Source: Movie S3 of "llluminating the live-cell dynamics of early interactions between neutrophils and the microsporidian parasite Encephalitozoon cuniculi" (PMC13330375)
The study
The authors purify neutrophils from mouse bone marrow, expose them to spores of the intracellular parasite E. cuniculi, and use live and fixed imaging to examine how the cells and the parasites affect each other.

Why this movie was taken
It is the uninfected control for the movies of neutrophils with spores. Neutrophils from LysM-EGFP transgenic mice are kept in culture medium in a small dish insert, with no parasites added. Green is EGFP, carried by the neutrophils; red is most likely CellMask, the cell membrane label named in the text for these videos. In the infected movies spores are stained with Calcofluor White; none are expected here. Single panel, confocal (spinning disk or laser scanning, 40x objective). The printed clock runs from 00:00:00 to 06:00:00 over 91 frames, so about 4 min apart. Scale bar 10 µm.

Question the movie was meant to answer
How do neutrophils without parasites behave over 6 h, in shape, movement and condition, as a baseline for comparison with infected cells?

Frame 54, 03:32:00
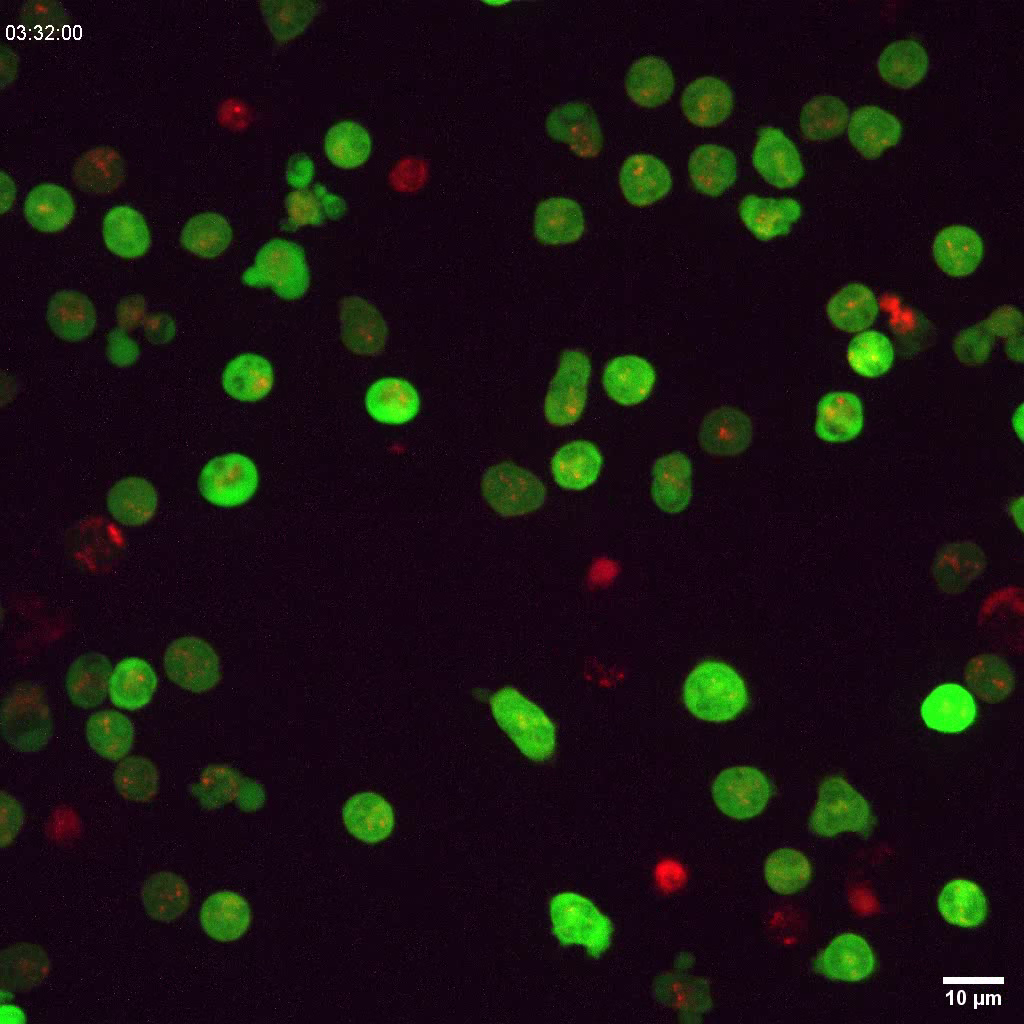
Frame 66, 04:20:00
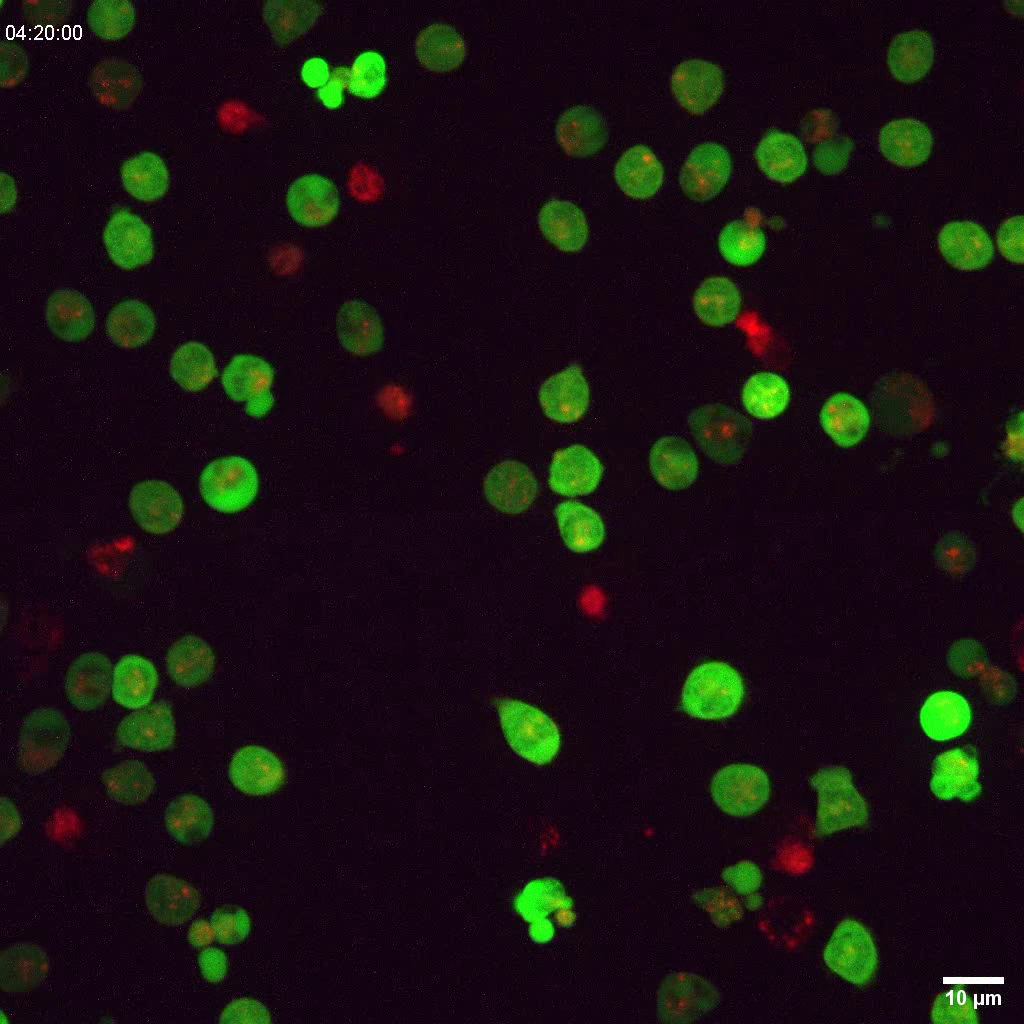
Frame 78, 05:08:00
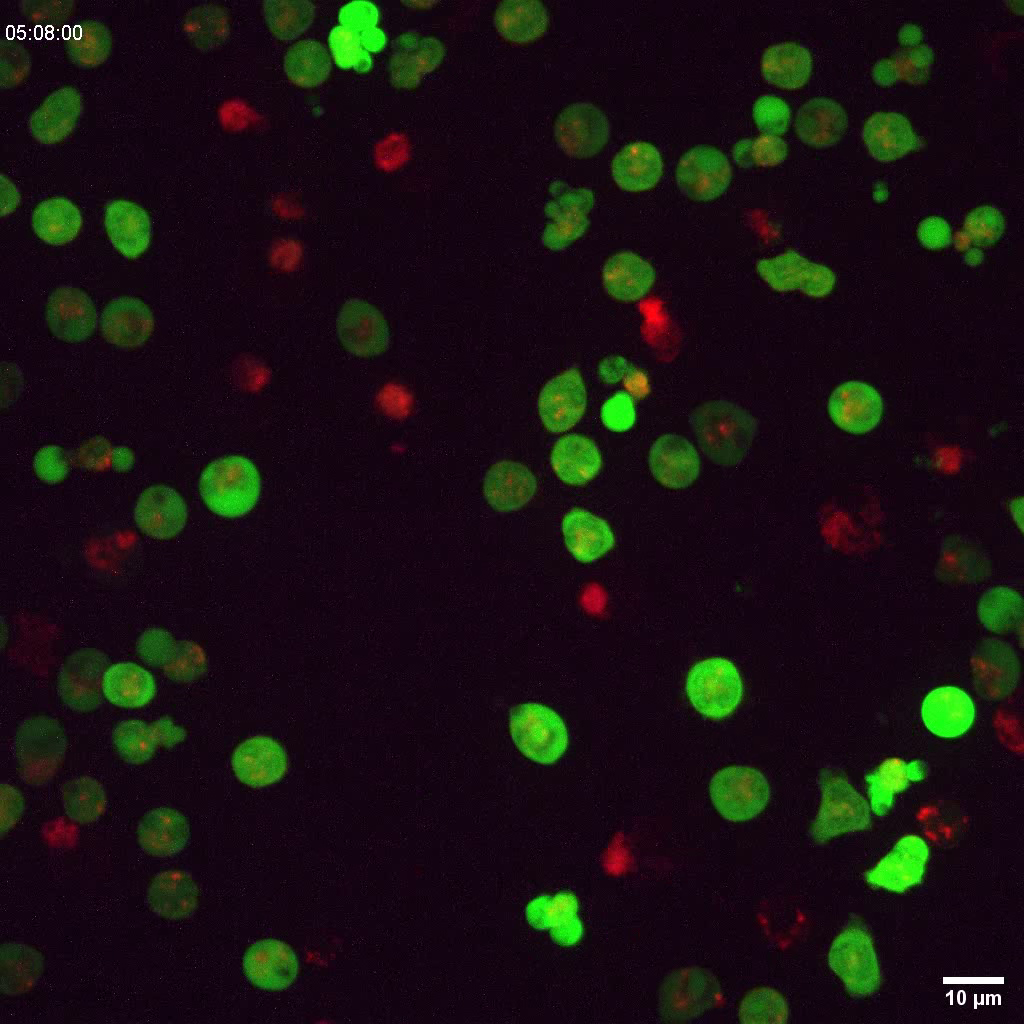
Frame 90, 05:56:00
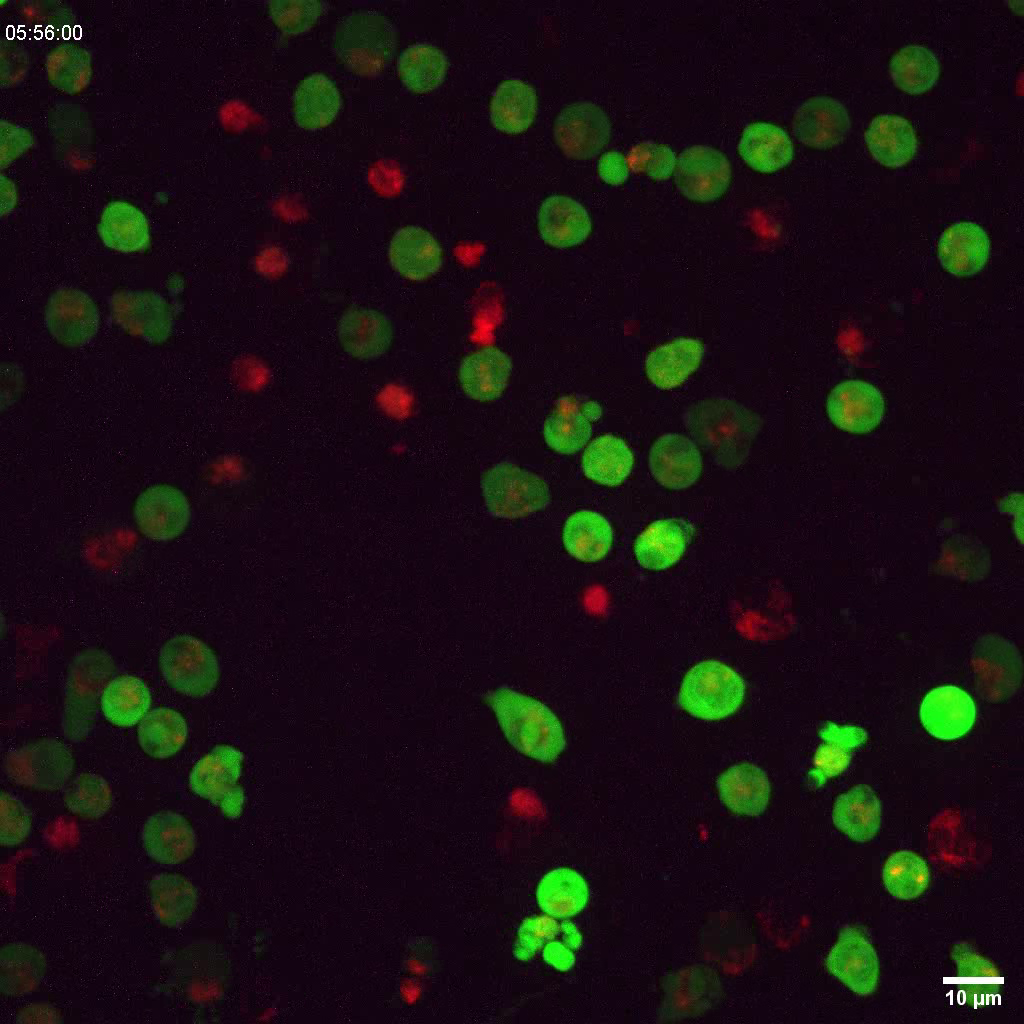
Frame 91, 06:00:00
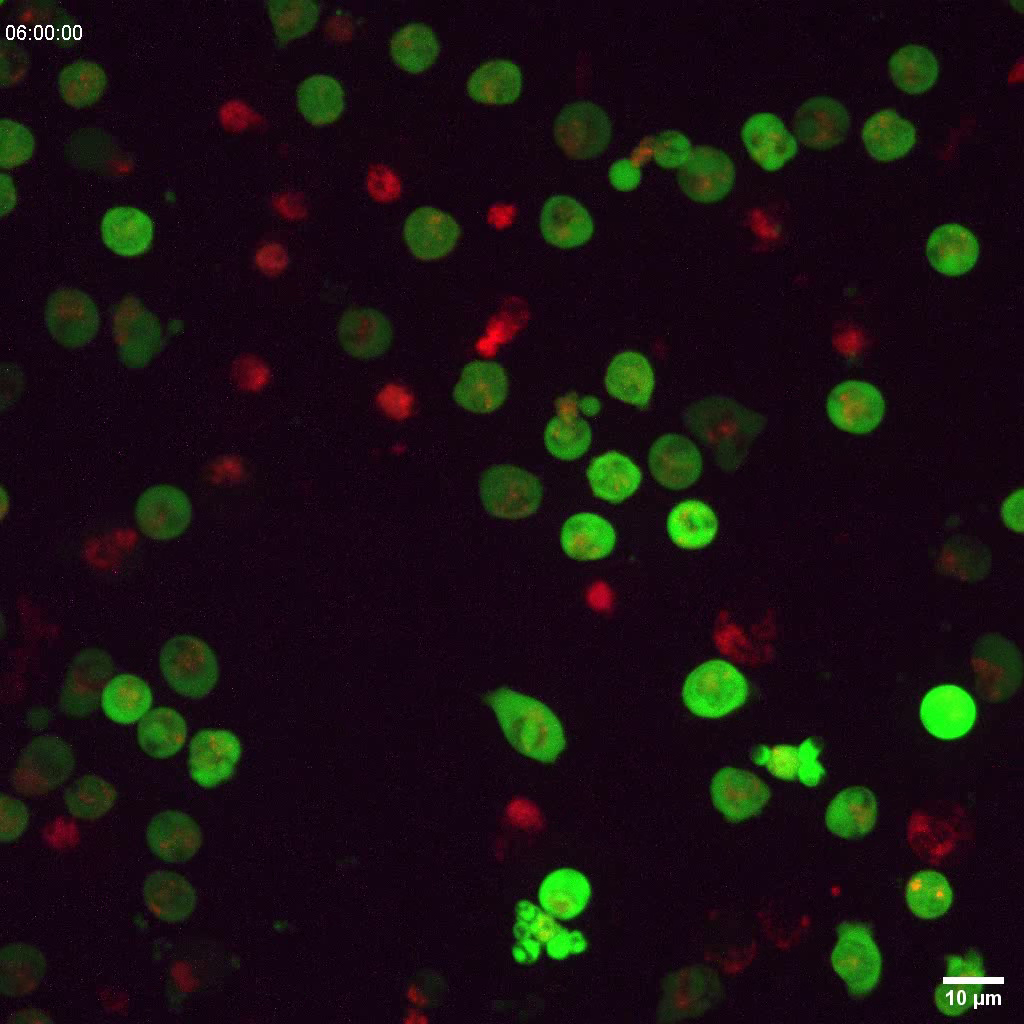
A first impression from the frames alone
A neutrophil splits into EGFP bulbs and a dye-rich body, reseals within about 28 min, then polarises again. Seen: at 04:24 the cell is two EGFP-filled bulbs beside a dye-rich part. It is one smooth oval by about 04:52, has a tapered tail again by about 05:28, and is still tailed at 06:00. Known: separation of cytosolic bulbs from an organelle-rich core is usually read as apoptotic disassembly. Inference: here the parts stayed joined, and the cortex and polarity machinery remained usable. That suggests either reversible non-apoptotic blebbing or recovery from an early apoptotic stage, and regrowth of a tail argues against swelling merely smoothing a dying cell. It would also make single-time-point rosette counts a poor death measure for comparison with infected cells.

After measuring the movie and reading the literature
Fragmented neutrophils rejoin, and many later burst
In one parasite-free control movie, a neutrophil breaks into bulbs, rejoins within about half an hour and regains a tail while lying almost still; thirteen other cells also broke up and rejoined, and six of those burst before the movie ended, so rejoining by itself does not show recovery.

What is missing comes first. No death marker, z-stack, illumination control or second movie exists here, and the test of whether whole cells lyse just as often without fragmenting gave no usable answer. Cause and mechanism are therefore untested.

The observation itself is sound. A tailed neutrophil in the parasite-free control breaks up between 04:20 and 04:24 into two EGFP-filled bulbs and a dye-rich piece, is one smooth oval by 04:52, and has a tail again at 05:28. The track is unbroken and its EGFP is roughly conserved, with a dip of about a tenth while smooth.

Whether it recovers is another matter. Before breaking up its outline changed constantly (median overlap 0.838, maximum 0.910); afterwards it hardly changes (0.950-0.988), while many other cells in the same frames do. The tail returns in one interval, at the old tail position, after a faint trace had been building there. Area creeps up and mean green falls. These fit a quiescent cell refilling an old attachment. They do not exclude slow re-spreading of a live cell: its final size is close to its original size, several other cells were equally still, and their fates are unknown.

The field offers a comparison. Thirteen other cells were seen by eye to fragment and rejoin. Six of the thirteen later lost EGFP, some after half an hour and one after nearly four hours. Seven had not by the end, five of them followed for under 50 min. None of the thirteen regained a tail or migrated. Three of the six that lysed had stayed green longer than the 68 min for which the focal cell could be followed, so its survival says little. Swelling before lysis was clear in cell B, but not general.

I therefore read rejoining as a stage that can precede lysis, and the focal cell as more likely dying than recovered, at about 0.55 against 0.28. The first reader's caution about counting rosettes once survives in narrower form: in this movie such a count misses cells that have already rejoined. It is not shown that fragmented cells survive.

The paper treats blebbing as a sign of death and shows one rosette still. Its plots give motion and shape only. Neurons can recover from blebbing once a stressor is removed (PMC10329692), and lysis after apoptotic disassembly is known in macrophages (PMC12401683). What remains new is the order seen in these neutrophils. A caspase reporter, propidium iodide and fast z-stacks followed to lysis would decide it.

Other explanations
1) Genuine recovery (reversible non-lethal blebbing, or return from early apoptosis), about 0.28. For: intact EGFP-positive cell, tail held 32 min, final size near the original, 7 of 13 rejoined cells unlysed. Against: almost no shape change afterwards, tail at the old site, 0 of 13 others regaining a tail or migration, 6 of 13 lysing.
2) Imaging or dye damage as a separate, non-death cause of transient blebbing, about 0.13 (it may also trigger the sequence above). For: 6 h two-colour confocal imaging of unstimulated cells. Against: onsets are spread over hours. No light-dose test is possible.
3) Cell replacement or overlying neighbour, under 0.03. Against: frame-by-frame continuity and approximately conserved EGFP.
4) Focus or compression artefact, under 0.02. Against: distinct bulbs in six consecutive frames, and moving cells in the frames where it is still.
Active re-polarisation versus passive tail refilling cannot be separated at 4 min intervals in a single view.

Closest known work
Nearest opened: PMC10329692 (keyword passages). Neuronal lines with blebbing and shrinkage return to normal shape after ethanol is washed out. Same: bleb reversal and shape regrowth. Differs: stressor removal, neurons, viability measured. Left as new: neutrophils without a removed stressor separating into bulbs and core, rejoining, and 6 of 13 then lysing.
PMC6414319 (keyword passages): dynamic and apoptotic blebs in human embryonic stem cells, both timed for formation and retraction. Same: retraction of apoptotic blebs is considered. Differs: surface blebs, not whole-cell separation.
PMC12401683 (keyword passages): apoptotic disassembly followed by NINJ1-dependent rupture in macrophages. Same: disassembly before lysis. Differs: fragments are released, not rejoined.
PMC10138317 (keyword passages): live human neutrophils with annexin V and PI; no rejoining in those passages.
Abstracts only: PMC4490561 (monocyte beaded protrusions), PMC5655817 and PMC6170572 (anastasis), PMC10657445 (swelling and NINJ1).

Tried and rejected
Cell swap: rejected. Compression freeze: rejected, other cells move in the same frames. Red/green ratio: drifts from 0.197 to mostly 0.18-0.20, one frame 0.161; no clear dye loss. Automatic fragmentation census: unreliable, with merges and switches in crowds, so the 13 were checked by eye in strips. Control test of whether cells lyse without fragmenting first: tried, gave 16 candidate EGFP losses, but the detector was not validated: a cell leaving or a drifting red remnant would also trigger it, so it settles nothing. That comparison, which a causal claim needs, is missing. Swelling as a general signature: not upheld, as tracks 46 and 8 and early cell C do not show steady growth. Ten literature searches found no matching neutrophil sequence; absence is not proven.

